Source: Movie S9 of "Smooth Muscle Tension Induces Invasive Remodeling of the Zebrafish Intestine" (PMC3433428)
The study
The authors use living zebrafish larvae to ask how the smooth muscle layer around the gut relates to the behaviour of the intestinal epithelium. They compare wild type with meltdown (mlt) mutants, which carry a mutation in the smooth muscle myosin gene myh11.

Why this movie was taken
It is one of a set of recordings of wild-type and mlt intestines at 72 and 76 hours post-fertilization (hpf). This is the wild-type larva at 72 hpf, with genotype Tg(miR194:mCherry; sm22a:GFP). Green (GFP) marks smooth muscle cells; red (mCherry) marks the intestinal epithelium and also the pronephric duct. The view is a single panel of sagittal confocal scans, in which the intestine appears as two apposed epithelial layers bordered by thin smooth muscle. For time-lapse imaging, larvae were anaesthetised with tricaine, embedded in agarose and kept at 28°C. One second of playback is 9 min of real time; frame interval and scale are not given, and no clock or labels are visible in the frames supplied.

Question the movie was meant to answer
What, if any, contractile activity does the intestinal smooth muscle show in a wild-type larva at this age?

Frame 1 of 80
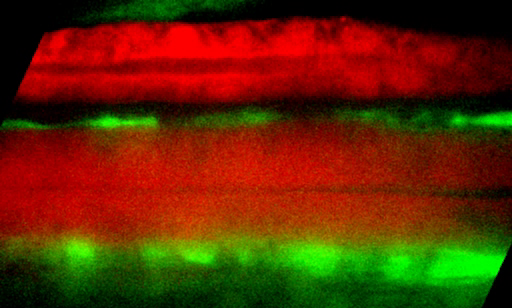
The larval gut here is a simple tube: two epithelial sheets, labelled by miR194:mCherry, meet apex to apex along a narrow, slit-like lumen, and sm22a:GFP smooth muscle lines their basal sides. The mCherry-positive tube running alongside, with its own thin lumen, is most likely the pronephric duct, a useful reference because it lies outside the gut muscle.

In smooth muscle generally, calcium-calmodulin activates myosin light-chain kinase, and phosphorylated Myh11 pulls on actin, squeezing the epithelium inside. In zebrafish, this layer differentiates from lateral plate mesoderm around the third day. The study describes peristaltic contractions in a wild-type gut at 76 hpf, so this larva is close to the onset of motility, and the movie asks whether its muscle already contracts. Tricaine blocks sodium channels and could dampen neural drive, but it need not silence the gut: peristaltic waves have been filmed in older larvae under tricaine (PMC5130169).

At this moment the gut looks intact and unconstricted: the epithelial layers are smooth, the lumen is nearly closed, and no local pinch indents either border. The muscle is thin and patchy beside the duct and broader on the opposite side, probably reflecting uneven reporter expression or the plane cutting the sheet obliquely. GFP reports smooth muscle identity, not tension, so only movement in later frames can reveal contraction.

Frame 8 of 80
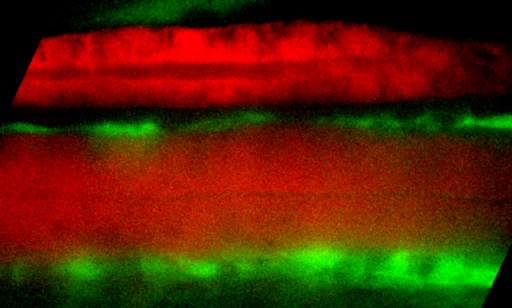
The intestinal smooth muscle shows no clear contraction over this interval: neither muscle layer forms a deepening indentation, and no constriction travels along the tube. A ring contraction should draw both muscle borders toward the lumen. Instead, the duct, the nearby muscle and the gut creep the same way together, which fits slow drift of the larva.

Two abrupt shifts ride on that drift. Just after the start the lumen line jumps toward the far wall and gapes, then returns in the next view. In the last step one stretch of far muscle moves outward while, at the other end, the muscle beside the duct moves toward the duct; the duct itself hardly shifts. The tube therefore bows and widens locally instead of narrowing, and the slit almost disappears. The gut may have been nudged by its neighbours or by activity outside the view, and a small tilt of the gut through the optical section could also hide the slit. Weak tone remains possible, and brief twitches between scans could be missed.

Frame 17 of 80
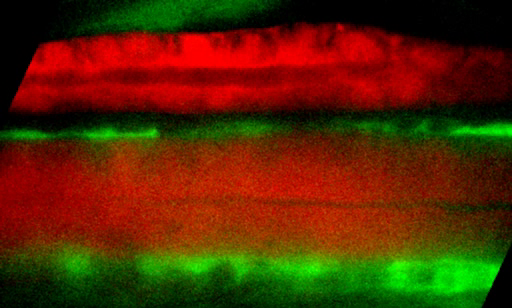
The intestinal smooth muscle still shows no clear contraction: neither layer forms a pinch that deepens or travels, and the epithelial sheets stay continuous. The bowed far wall springs back in the first step, and a smaller bulge of the same stretch appears a few views later and also reverses at once, again with the duct almost still. These are momentary displacements, not a held shape. Over the whole interval the duct, the muscle beside it and the lumen move slightly in the same direction, which points to drift of the larva rather than muscle pulling on the gut.

The lumen remains the most variable feature. It widens toward one end, almost vanishes in the next view, then returns as a thin slit. When it vanishes, the muscle near the duct blurs over the epithelium and dark gaps appear at that epithelial margin, with no matching inward movement of both muscle layers. That suggests the optical section is moving through the tube, although small movements of the gut could contribute. Muscle with little or no phasic activity would fit, but weak tone cannot be excluded.

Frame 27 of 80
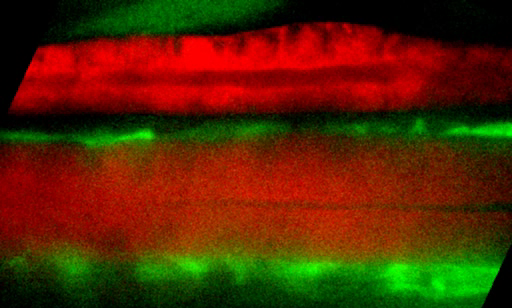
The intestinal muscle still produces no ring contraction, but one stretch of muscle beside the duct changes shape. This GFP-bright segment lies nearly flat at first. Late in the interval it tilts, one part dipping toward the epithelium while its blunt end lifts slightly and brightens. The tilt builds over successive views and persists, so it is more than flicker.

The change stays local: the far muscle does not move inward opposite it, the lumen remains a thin, nearly straight slit, and the segment does not clearly shorten. A coordinated squeeze through Myh11 should draw in both sides. More likely, a young muscle cell is slowly adjusting its shape or attachment, or a different part of the sheet is entering the optical plane; the duct's contour and lumen also change slightly, which supports some plane shift. Weak contraction within a single cell remains possible, but there is still no sign of a propagating wave.

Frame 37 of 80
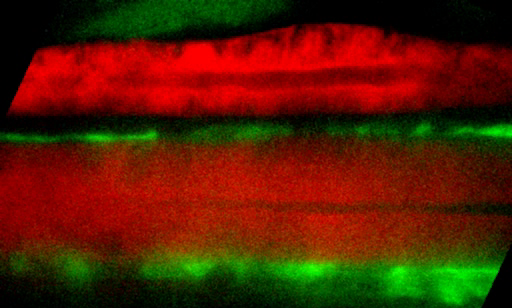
The gut lumen opens and narrows twice toward one end, while the muscle still forms no ring constriction. Each time the slit roughly doubles in width for about a single view, the far epithelial sheet and its muscle shift outward together and also slide lengthwise toward the gaping end; in the first opening the muscle beside the duct moves slightly the other way. They come back as the slit narrows. The second closure is nearly complete before the slit parts a little again. The epithelial sheets do not thin, so the walls are parting rather than the cells changing shape.

The duct barely moves during these swings, neither sideways nor lengthwise, so real gut movement is likely, though a small tilt of the gut through the section remains possible. Luminal fluid may be pushed in by activity outside the view, or weak muscle tone may be varying. Neither is shown directly, and no pinch travels along the tube.

The tilted muscle segment has flattened again and stays flat, so its earlier change was reversible, not a lasting rearrangement.

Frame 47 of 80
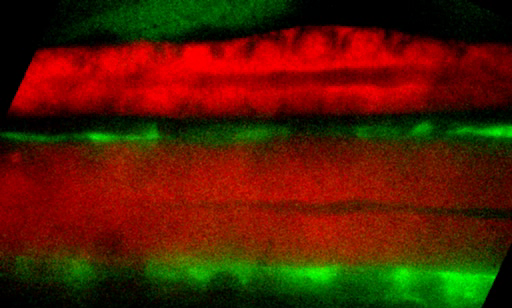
The gut wall bulges briefly twice, but the intestinal muscle forms no ring contraction. In the first step one stretch of far muscle jumps outward, widening the tube there by nearly a fifth, while the muscle beside the duct moves toward the duct further along and the slit thins and arches the same way. The next view is back to normal. A weaker version follows a few views later and reverses just as quickly. The duct shifts only slightly and keeps its internal pattern, so this is mainly a displacement of the gut itself. A push from fluid or from contraction outside the view could do it, as could a small jerk of the larva; muscle in this stretch is not squeezing, because the tube widens.

Between and after these jolts, both muscle layers return to nearly level. The slit opens moderately once, then bows gently toward the duct and stays bent to the end, although neither muscle border bends to match. Small adjustments of epithelial cells or luminal fluid could do this; the duct's more scalloped margin suggests that a slightly different optical section contributes.

Beside the duct, the blunt end of the muscle segment gradually thickens and lifts again without the segment clearly shortening, which is weak evidence for contraction.

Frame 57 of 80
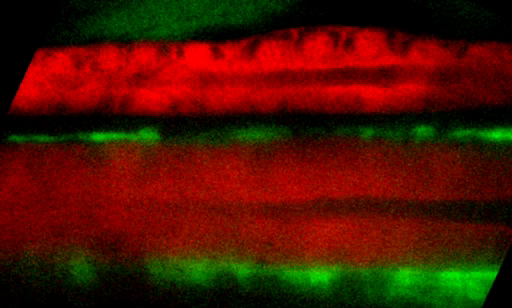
The gut lumen opens again toward the same end, this time without the muscle layers moving clearly apart. The slit gapes for one view, narrows, then opens in a single step and stays about twice as wide for the rest of the interval, widest now, so this opening is held and is more than flicker. Both apical borders retreat while the GFP-positive layers stay almost level, which makes the mCherry-positive sheets thinner beside the gap. That differs from the earlier swings, when the far wall moved outward as a unit.

Fluid entering the lumen could press the apical surfaces apart and slightly flatten the epithelial cells, or the section may now cut closer to the widest part of the lumen. The gaps along the duct's margin look sharper and a notch in the far muscle has filled in, so a plane shift may contribute.

The muscle shows no pinch, shortening or travelling constriction. Its level borders argue against active squeezing here, although a drop in weak tone or a push of fluid from outside the view cannot be ruled out.

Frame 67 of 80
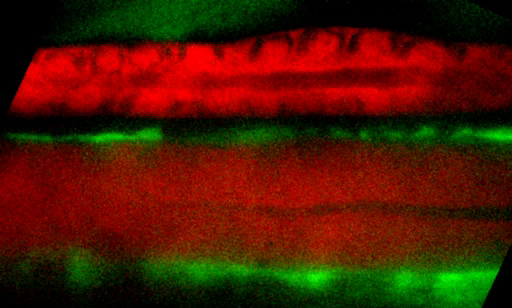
The gut lumen closes toward a thin slit, and the muscle again does not visibly squeeze it shut. The wide opening persists briefly, then collapses in one abrupt step. It partly reopens in the very next view, narrows again, and then fluctuates, widening a little by now toward the same end with its gentle bend still present. As it closes, the apical borders come together and the mCherry-positive sheets look thicker, while both GFP-positive layers stay nearly level: the reverse of the preceding opening.

The duct keeps its overall shape through the abrupt step, which makes real gut movement plausible. Fluid leaving along the tube, letting the epithelium relax back, would fit, and so would fluid shuttling back and forth past this stretch. A shift of the gut through the optical section remains possible, since the far muscle later looks more continuous.

Beside the duct, the hump at the muscle segment's blunt end smooths out and the segment reaches slightly further along instead of shortening. No pinch forms or travels, so any contraction here must be weak, brief or outside the view.

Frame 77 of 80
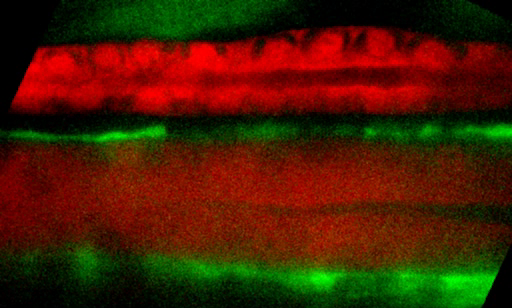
The gut wall bulges once and springs back, and the lumen keeps opening and closing, still without a ring contraction. The slit first gapes for a single view and narrows. Midway through the interval one stretch of far muscle jumps outward, widening the tube there by about a tenth, while further along the muscle beside the duct moves toward the duct and the slit at the usual open end almost vanishes. The next view restores the wall and the slit, so the displacement is momentary. The duct moves only slightly and keeps its internal pattern. Fluid pushed in from outside the view, or a small jerk of the gut, could do this; the local widening argues against active squeezing in that stretch.

The slit then narrows and widens again at the end of the interval as the nearby muscle moves toward the duct and the far muscle shifts slightly outward and lengthwise. This resembles the earlier paired swings and is probably passive, from luminal fluid or weak tone.

The muscle segment beside the duct holds its tilted shape, again without clear shortening. The evidence favours muscle that is present but largely quiet: no pinch has propagated in the frames examined. Tricaine may contribute, and brief twitches between scans could be missed.

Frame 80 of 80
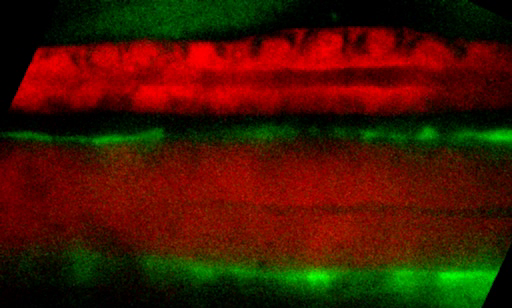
The gut narrows again at the end where its lumen usually opens, this time with both walls moving inward, but the muscle forms no ring constriction. Most of the inward shift comes in the first step, when the muscle beside the duct moves toward the epithelium and the far muscle moves slightly toward the lumen; the slit then stays thin while the muscle layers remain almost level. The duct barely moves, so whole-larva drift is an unlikely cause. A slight rise in muscle tone could do this, but so could luminal fluid leaving and the walls relaxing back, as in the earlier swings. The muscle segment near the duct dims without clearly shortening.

Across the movie, the lumen repeatedly opens and closes and the wall occasionally jolts outward for a single view, yet no deep, held or travelling pinch appears. Wild-type smooth muscle at 72 hpf therefore looks largely quiet, with weak tone, brief twitches or activity outside this stretch not excluded. Tricaine alone need not explain that quiet, because peristalsis has been recorded under it in older larvae (PMC5130169). This is the wild-type baseline against which the mlt gut can be judged.

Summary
The 72 hpf wild-type gut is an epithelial tube whose apical surfaces face a slit-like lumen and whose basal sides are bordered by sm22a:GFP smooth muscle. In smooth muscle generally, Myh11 pulling on actin narrows the tube. Here the muscle layers stayed almost level in most views, while the lumen changed repeatedly. Times are frame numbers, because the playback rate needed to convert them to minutes is not given.

From frames 1 to about 20, gut and duct shifted together, indicating drift of the larva. One stretch of far wall jumped outward for a single view at frames 8, 11, 38, 41 and 72, and recovered by the next. At frames 30 and 34 the lumen opened at one end as the walls parted and the far wall slid lengthwise. The slit was bent by frame 47, opened in one step at frame 52, stayed wide to frame 59, then closed abruptly at frame 60 and partly reopened, with little muscle movement. Small paired wall movements recurred around frames 77 to 78. Luminal fluid, weak muscle tone, activity outside the view and optical-plane shifts could each contribute. Both reporters dimmed, probably from bleaching or a plane change.

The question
The wild-type intestinal smooth muscle shows no clear contractile activity: I saw no ring constriction, deepening pinch or travelling wave. Frames 1, 17, 47, 67 and 80 show both muscle layers nearly level and the tube close to its original calibre. By contrast, in the study's 76 hpf wild-type movie one stretch of gut narrows by about a third or more over several frames and stays narrow; nothing comparable happens here. The best candidates for weak or distant activity are the paired wall movements at frames 30, 34 and 77 to 78, and the single-view jolts at frames 38, 41 and 72. The jolts widen the tube locally by roughly a tenth to a fifth, so they are not squeezing in that stretch.

The movie answers the question partly. It argues against sustained or strong contraction in this larva and region, but brief twitches between scans, weak tone and effects of tricaine remain possible. Tricaine alone need not silence the gut, since peristalsis has been recorded under it in 7-day larvae (PMC5130169).

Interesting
The lumen repeatedly opens toward the same end, sometimes without muscle movement (frames 52 to 60). Fluid may be moving along the tube. I am moderately sure the calibre of the slit changes, but unsure of the cause. Fast volumetric imaging with a luminal dye, with and without myosin inhibition, could separate fluid flow from muscle tone.

The single-view jolts repeat one pattern: one stretch of far wall moves out while the muscle beside the duct, further along, moves toward the duct. The duct hardly moves, so the gut itself is probably displaced. A contraction elsewhere, or a small body movement, could do this. Faster imaging of a longer stretch would show whether each jolt is part of a wave.

One muscle segment beside the duct lifts and flattens its blunt end several times without clearly shortening (compare frames 17, 27, 37, 47 and 80). It could be an immature cell adjusting its shape or attachment, or weakly contracting. Confidence is low; mosaic membrane labelling with a calcium reporter would test this.

The pronephric duct's margin away from the gut becomes more scalloped, with dark clefts by frames 67 and 80. Duct cells may be changing shape or moving; collective migration and stretch of pronephric cells are known from other zebrafish work (PMC3399848). The change is clear, but a plane shift is at least as likely. Tracking labelled duct nuclei and membranes in three dimensions would distinguish them.

